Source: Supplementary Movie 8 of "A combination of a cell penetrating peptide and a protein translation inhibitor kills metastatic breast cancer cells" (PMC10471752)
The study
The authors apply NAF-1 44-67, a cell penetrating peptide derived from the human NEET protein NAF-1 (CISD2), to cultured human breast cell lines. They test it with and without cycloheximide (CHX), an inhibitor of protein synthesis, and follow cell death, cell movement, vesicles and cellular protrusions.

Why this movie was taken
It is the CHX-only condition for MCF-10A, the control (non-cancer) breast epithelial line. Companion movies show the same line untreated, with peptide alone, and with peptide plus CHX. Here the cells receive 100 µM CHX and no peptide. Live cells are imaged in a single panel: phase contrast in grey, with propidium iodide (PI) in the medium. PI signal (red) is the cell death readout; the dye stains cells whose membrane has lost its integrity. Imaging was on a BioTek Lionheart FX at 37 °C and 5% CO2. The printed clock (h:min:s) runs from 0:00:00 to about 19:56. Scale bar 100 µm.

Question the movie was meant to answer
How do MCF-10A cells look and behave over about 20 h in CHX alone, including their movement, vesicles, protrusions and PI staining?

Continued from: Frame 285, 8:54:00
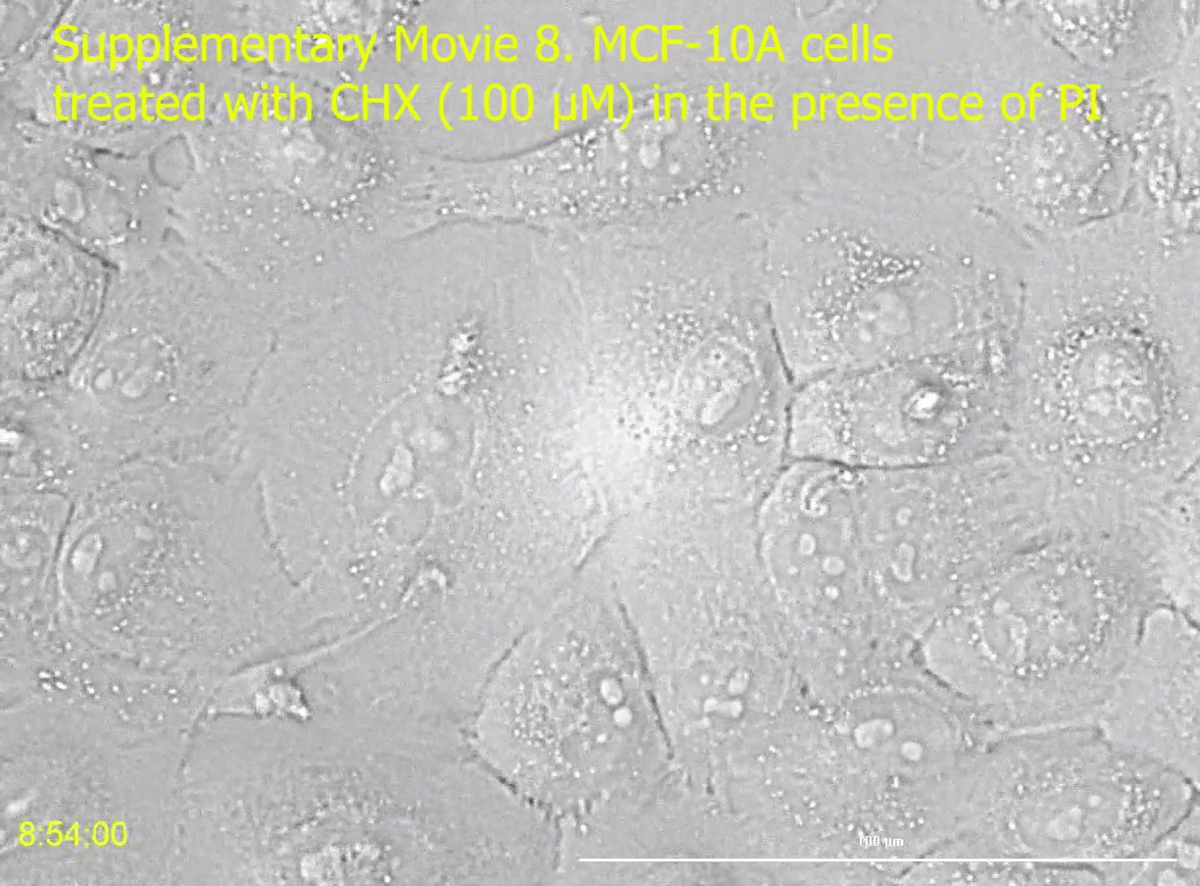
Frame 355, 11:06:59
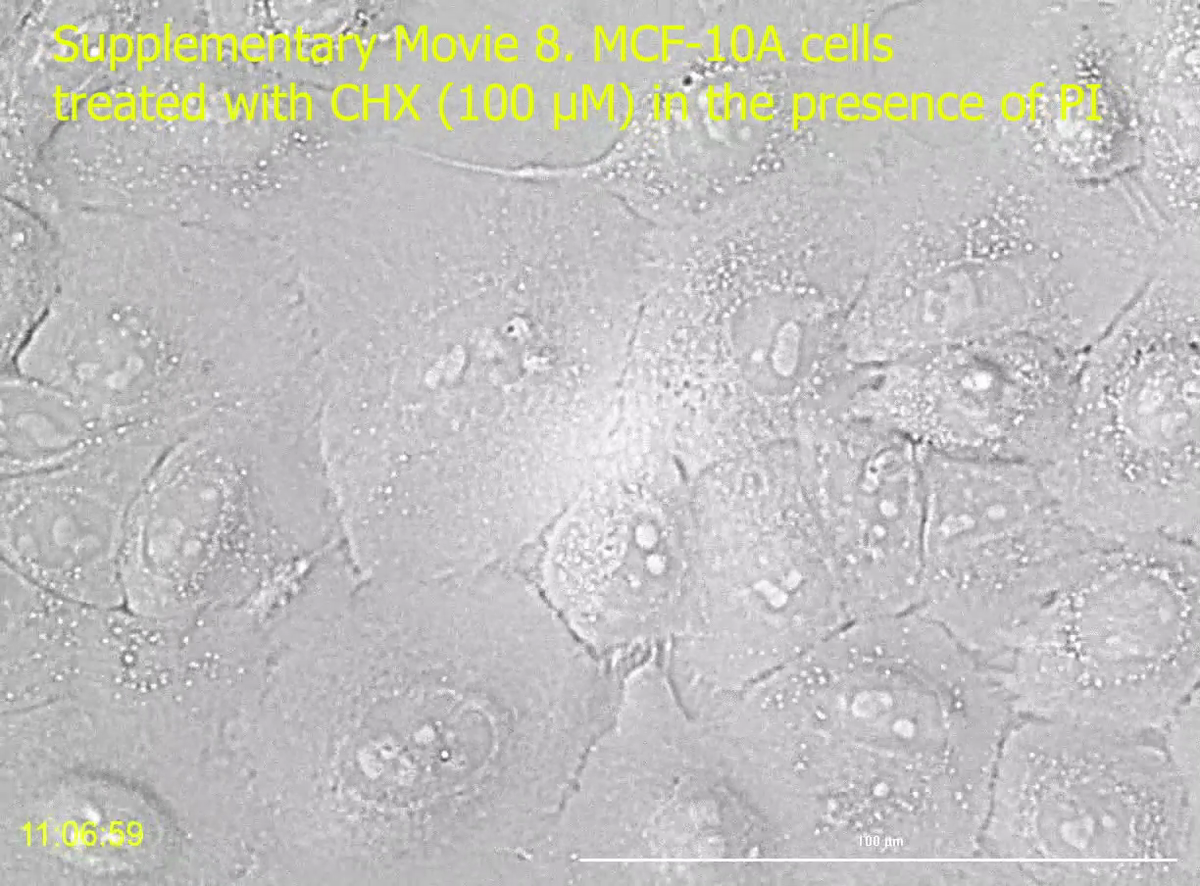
The cells keep crawling eleven hours into the recording, so their stored motility proteins remain sufficient. The cell climbing from below moves about 27 µm upward, roughly 12 µm/h, and rounds up its granular body while comb-like, probably retraction, fibres hold its rear. Another cell follows from the lower left by about 23 µm, whereas an upper left nucleus barely moves, ruling out stage drift. The uppermost central cell's broad rear thins to a thread roughly 30 µm long, as expected when a body advances faster than its rear adhesions release.

The large cell left of centre moves about 19 µm up and to the right, but its supposed dragged tail shortens and, after 10:01, shifts almost 30 µm the opposite way. I now think it detached, or was material carried by a neighbour.

The two nuclei below the hooked body now lie on either side of a sharp border, so they probably belong to separate joined cells. Borders and nucleoli fade at times between about 9:03 and 10:25 through focus alone. No PI or clear vacuolation appears.

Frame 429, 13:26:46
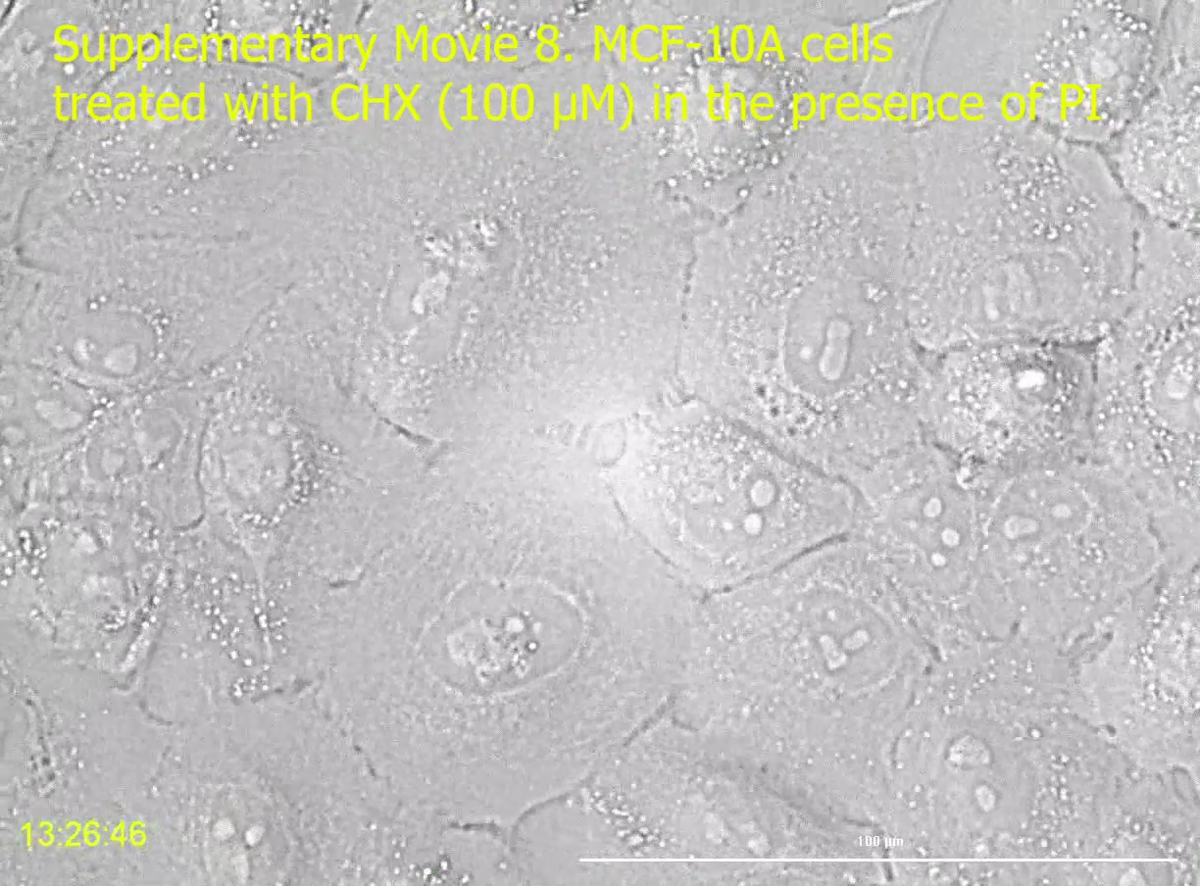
The cells are still migrating at 13 hours, with several rearranging as a loose group, so existing actin, myosin and adhesion proteins remain sufficient. The cell that climbed from below turns rightward, moving about 20 µm. Its comb-like rear fibres are drawn in by about 12:41 and its compact body spreads, consistent with adhesion release followed by respreading. The two cells below it move 15-18 µm down and rightward, while the large left-of-centre cell retracts its lower rim and shifts about 12 µm upward, excluding stage drift. The large cell below that one fills in behind, travelling about 24 µm up and rightward.

A left-hand cell advances about 17 µm and leaves a thin, granule-lined process, probably its tail. The granular cell on the right compacts between taut borders; its own contraction or neighbours' pulling could explain this. The hooked body slips past the nucleus beneath it and crumples, favouring surface material. The border between the paired nuclei fades, so their separate-cell reading is less secure. No PI appears.

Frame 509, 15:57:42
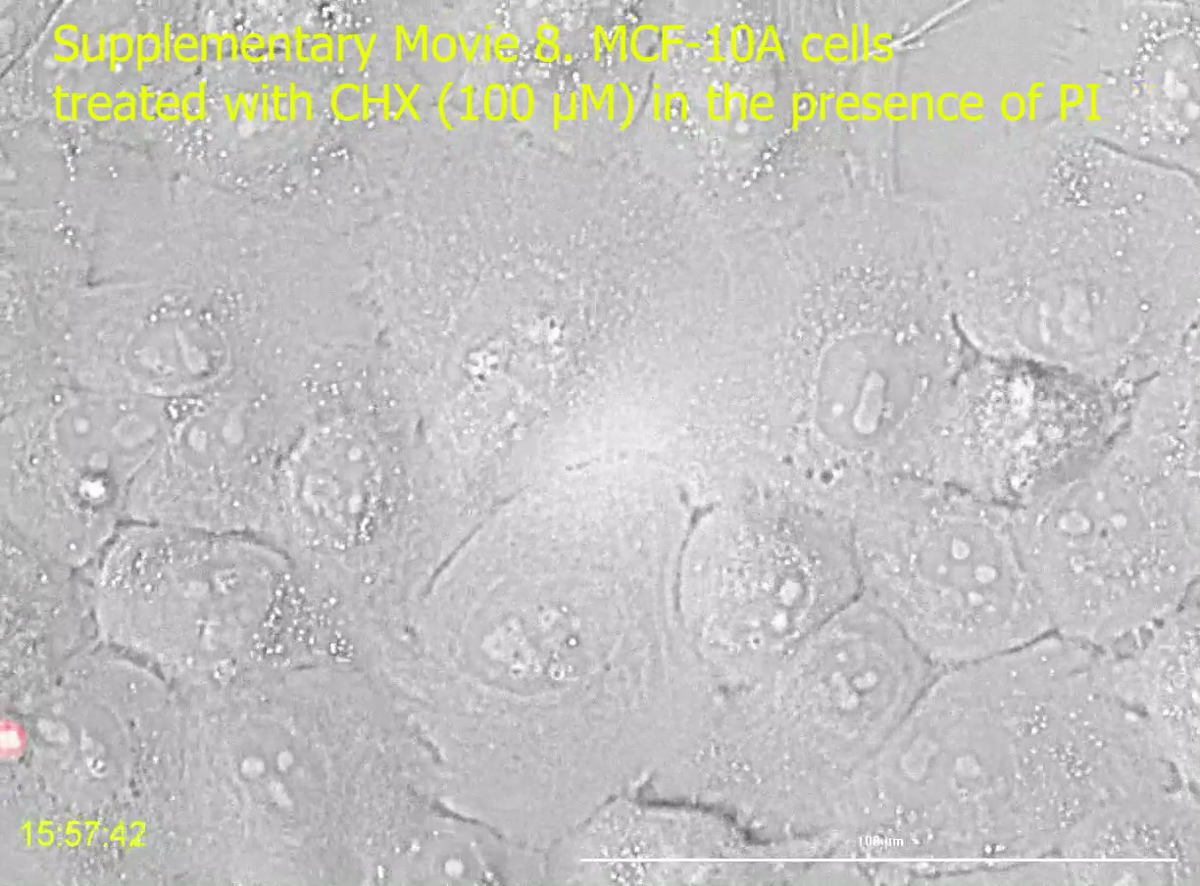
The sheet now shows its first PI signal, a compact body at the lower left edge, in view by 15:35. Its membrane has failed, exposing nucleic acid, as expected for a dead cell or fragment. Nearby cells are moving rightward, so it was probably carried into view already positive; when it died and whether CHX caused it are unknown. The intact nucleus beside it and every other visible cell exclude PI. A refractile body farther up the left side entered similarly and stays negative.

The living cells still migrate. Left-hand cells travel 12-20 µm rightward, while the lower right nucleus drifts slightly left and the large central nucleus barely moves, excluding stage drift. The cell right of centre moves about 15 µm downward, and its lower left neighbour spreads an arched margin into the vacated zone.

The lower left cell takes up the granules as a cluster at its advancing side, so I probably misassigned them to its neighbour's tail, which is gone by 14:20. Its borders tighten, probably through actomyosin tension.

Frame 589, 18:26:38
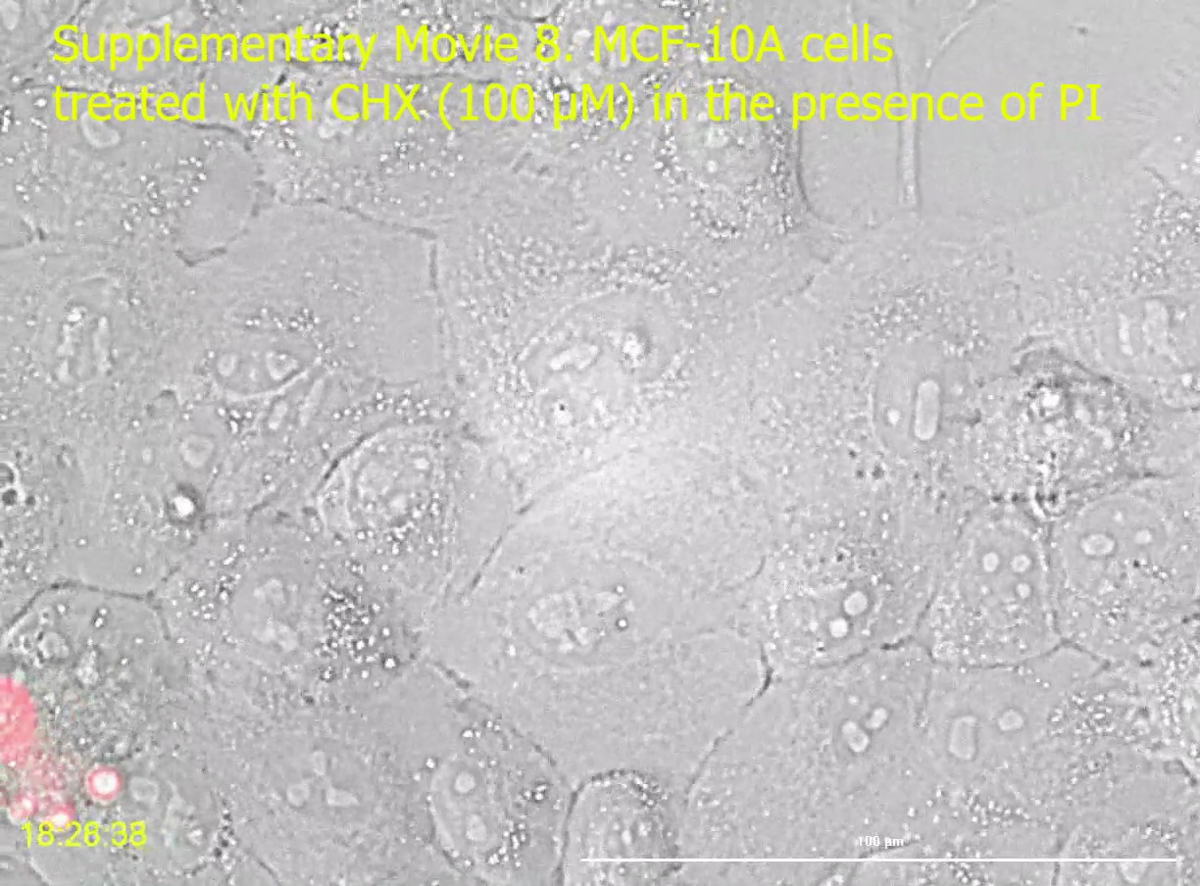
The cells now share the left edge with a cluster of dead material, while the living sheet keeps migrating. The first PI-positive body moves about 16 µm rightward; more positive fragments follow by 16:42, then from 17:28 a larger, smooth PI body, possibly a dead cell's nucleus. They enter from outside the field already stained, so the moment and cause of membrane failure remain unseen. The adjoining granular cell contains ring-like vesicles and may be engulfing fragments, or the large body may be its own nucleus. Every other visible cell excludes PI.

At the lower edge, a PI-negative cell rounds up, and between about 16:38 and 16:47 its bright body cleaves into two rounded lobes with small blebs around the outer one. From about 17:18 the visible lobe respreads as a granular dome. This looks like division, with a furrow and two cells that reflatten, but the field edge cuts it off and no chromosomes are seen; a contracting cell drawn into lobes, or a second cell hidden behind it, remains possible. If it was mitosis, this cell had enough cyclin B or had already committed to divide.

Left-hand cells travel about 8-15 µm rightward, with the granule cluster keeping its place beside its nucleus, supporting its reassignment. A nucleus at lower right moves under 1 µm, arguing against stage drift.

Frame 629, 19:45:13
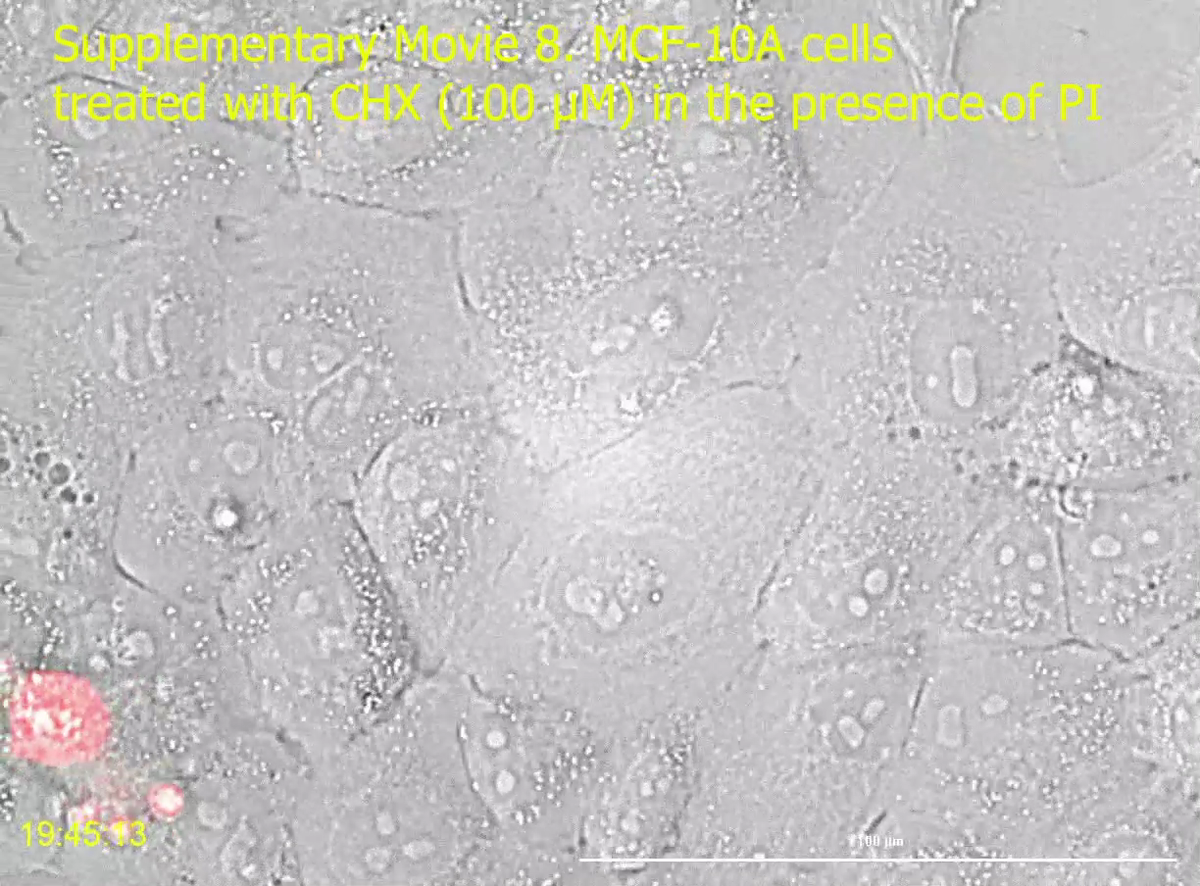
The MCF-10A sheet is still migrating nearly 20 hours into CHX, and I see no living cell in the field turn PI-positive. Left-hand and central nuclei travel about 5-7 µm rightward, while the paired nucleoli at lower right barely move, excluding stage drift. The granule-cluster cell presses its granules into a band along a border that straightens to nearly 30 µm, probably a junction under actomyosin tension. Below it, the dome left by the earlier rounding event flattens and lengthens, confirming that it survived.

The large PI body enters more fully as a 17 µm disc with nucleolus-like spots, so a dead cell's nucleus is now likelier than a fragment. It and the smaller fragments ride rightward 10-13 µm with the granular neighbour; engulfment remains unproven.

A cell with a cluster of vacuole-like vesicles enters at the left edge, probably already vacuolated; most others show only granules. At upper right, a fibre running into a smooth area retracts upward into a fan, probably releasing its adhesions. From about 18:44 the sheet shows a concave, cusped edge below that area, and it creeps a few micrometres upward into it, so the smooth area is probably open substrate that the sheet is slowly covering.

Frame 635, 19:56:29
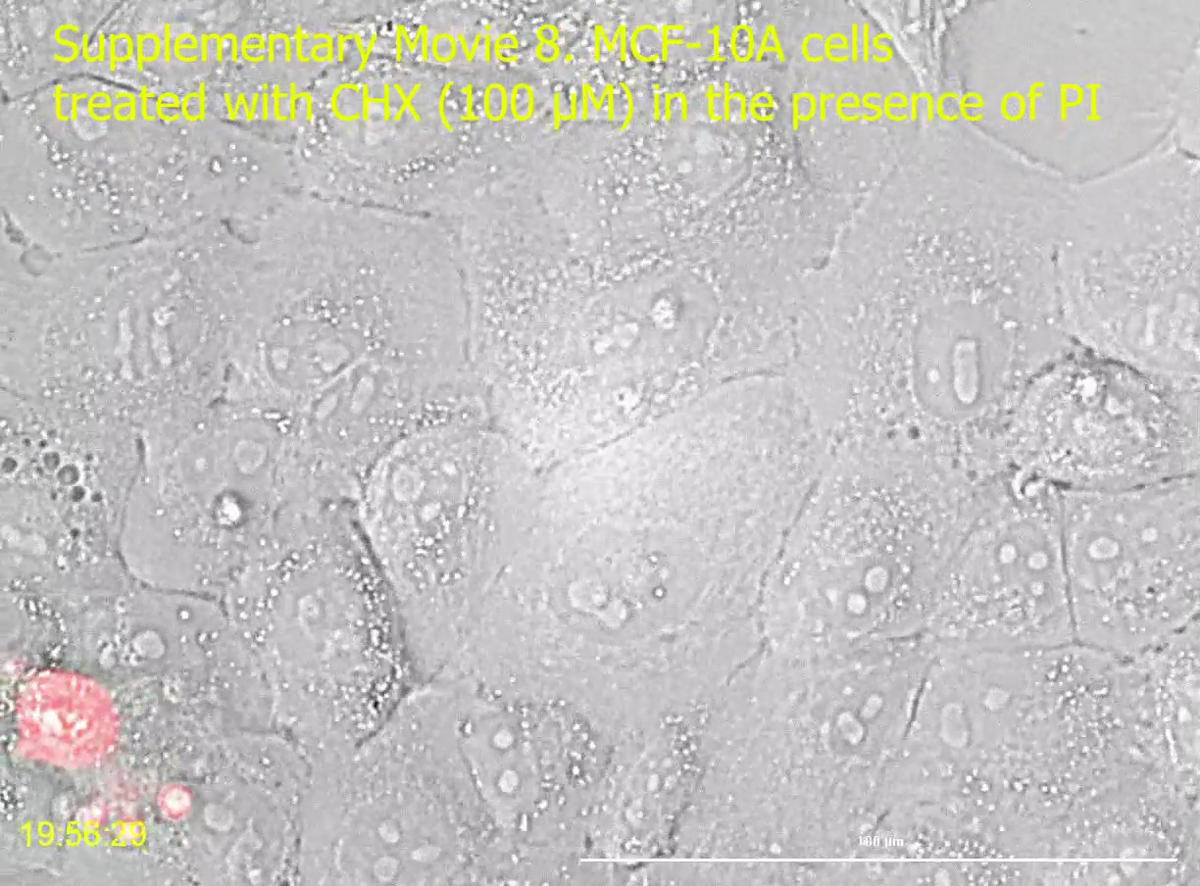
The MCF-10A cells end the recording motile and PI-negative, apart from the dead material that entered at the left edge. Little moves in these last 11 minutes: most patches of the sheet shift about 1 µm or less, and the dead material and vacuolated cell ride rightward only 1-2 µm, with no obvious new vacuoles.

At upper right, the sheet's concave free edge stands out again as a continuous curve with a cusp. The same edge lies in nearly the same place as earlier in the hour, so its sharper line reflects contrast and local tension and not a fresh opening. Its arcs between fixed points are what actomyosin under tension makes along a free edge, and the smooth area beyond is probably bare substrate.

At left, the cell bearing the refractile granule sharpens its lower border into a continuous curve, probably a taut junction, while a border near the centre fades.

Across 20 hours, long-lived cytoskeletal and adhesion proteins probably sustained migration. No division was clearly completed in view, apart from the possible cleavage at the lower edge, and vacuoles did not clearly spread.

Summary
MCF-10A cells crawl as a loosely joined sheet: actin pushes out thin margins, integrins grip the substrate, and actomyosin pulls rears and junctions taut. CHX should leave them dependent on existing proteins, although this movie does not measure translation. In HepG2 cells under CHX, cyclin D1 halves in under 0.5 h but β-actin lasts over 4 h (PMC2904705). In the first 45 minutes the central cell rounded and respread, while a cell at the right margin crawled left at up to about 27 µm/h, stalled and by 2:10 had reversed. Focus shifts confused several other changes. Between about 3 and 6 hours several cells moved mostly rightward at 10-13 µm/h. From 8:54 to 13:27 rears thinned, retracted and respread, while some cells slowed. Movement continued to the end, with left-hand and central nuclei shifting 5-7 µm between 18:27 and 19:45. At 16:38-16:47 a rounded cell at the lower edge cleaved into two lobes, possibly dividing, and the visible lobe later respread. PI-positive material entered at the lower left from about 15:28, already stained. Stored, long-lived proteins probably sustained this activity.

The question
The movie answers this largely. In CHX alone most cells stay attached, motile and PI-negative for about 20 hours; 0:33:47, 2:10:43 and 11:06:59 show no PI. By 19:56:29 PI marks a large nucleus-like body and fragments at lower left, but no cell becomes positive in view. The companion untreated movie sets the background: there a cell turns PI-positive within the field at about 6:35, so this much death needs no CHX. Net movement over 45-minute windows has a median of about 5.5 µm/h here against 7.1 untreated, and 4.9 against 4.7 once movement shared by the whole field is removed, so CHX alone does not obviously slow local crawling. Peptide plus CHX gives about 3.6, or 2.3 with shared movement removed. These are single fields that differ in density and focus. Protrusions are mostly thin lamellae, tapered rears and short fibres, such as the tapered domed cell at 0:33:47 and the combed rear at 11:06:59. Granules are common. Vacuole-like vesicles are confined to a few cells: one at the lower edge early, one at the left edge around 4:30-6:23, and one entering there late.

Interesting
1. Many nucleoli look smooth, discrete and rounded, with some rods, at 11:06:59 and 19:56:29. Loss of ribosomal proteins, especially uL5 and uL18, is known to disturb nucleolar structure (PMC4897761), so a blocked supply could do the same. Confidence is low, because rounded nucleoli already show at 0:33:47. Fibrillarin and NPM1 imaging, a nascent-rRNA assay and untreated cells at fixed focus would test this.

2. One rounded cell at the lower edge appears to cleave into two after more than 16 hours in CHX. A cell already committed to mitosis, or incomplete inhibition, could explain it; so could contraction into lobes or an overlapping cell. Confidence is low to moderate, because the field edge hides half the event. A chromatin marker, a wider field and a puromycin-labelling check of translation would decide.

3. The PI-positive disc is about 17 µm wide with nucleolus-like spots, not visibly shrunken, and rides with its neighbours. This hints at necrosis-like membrane failure, though the nearby small fragments also fit apoptosis followed by lysis. I am moderately sure it is a nucleus, but unsure of the death route or any engulfment. Wider-field imaging with annexin V, a caspase-3/7 reporter, caspase inhibition and membrane labelling would help.

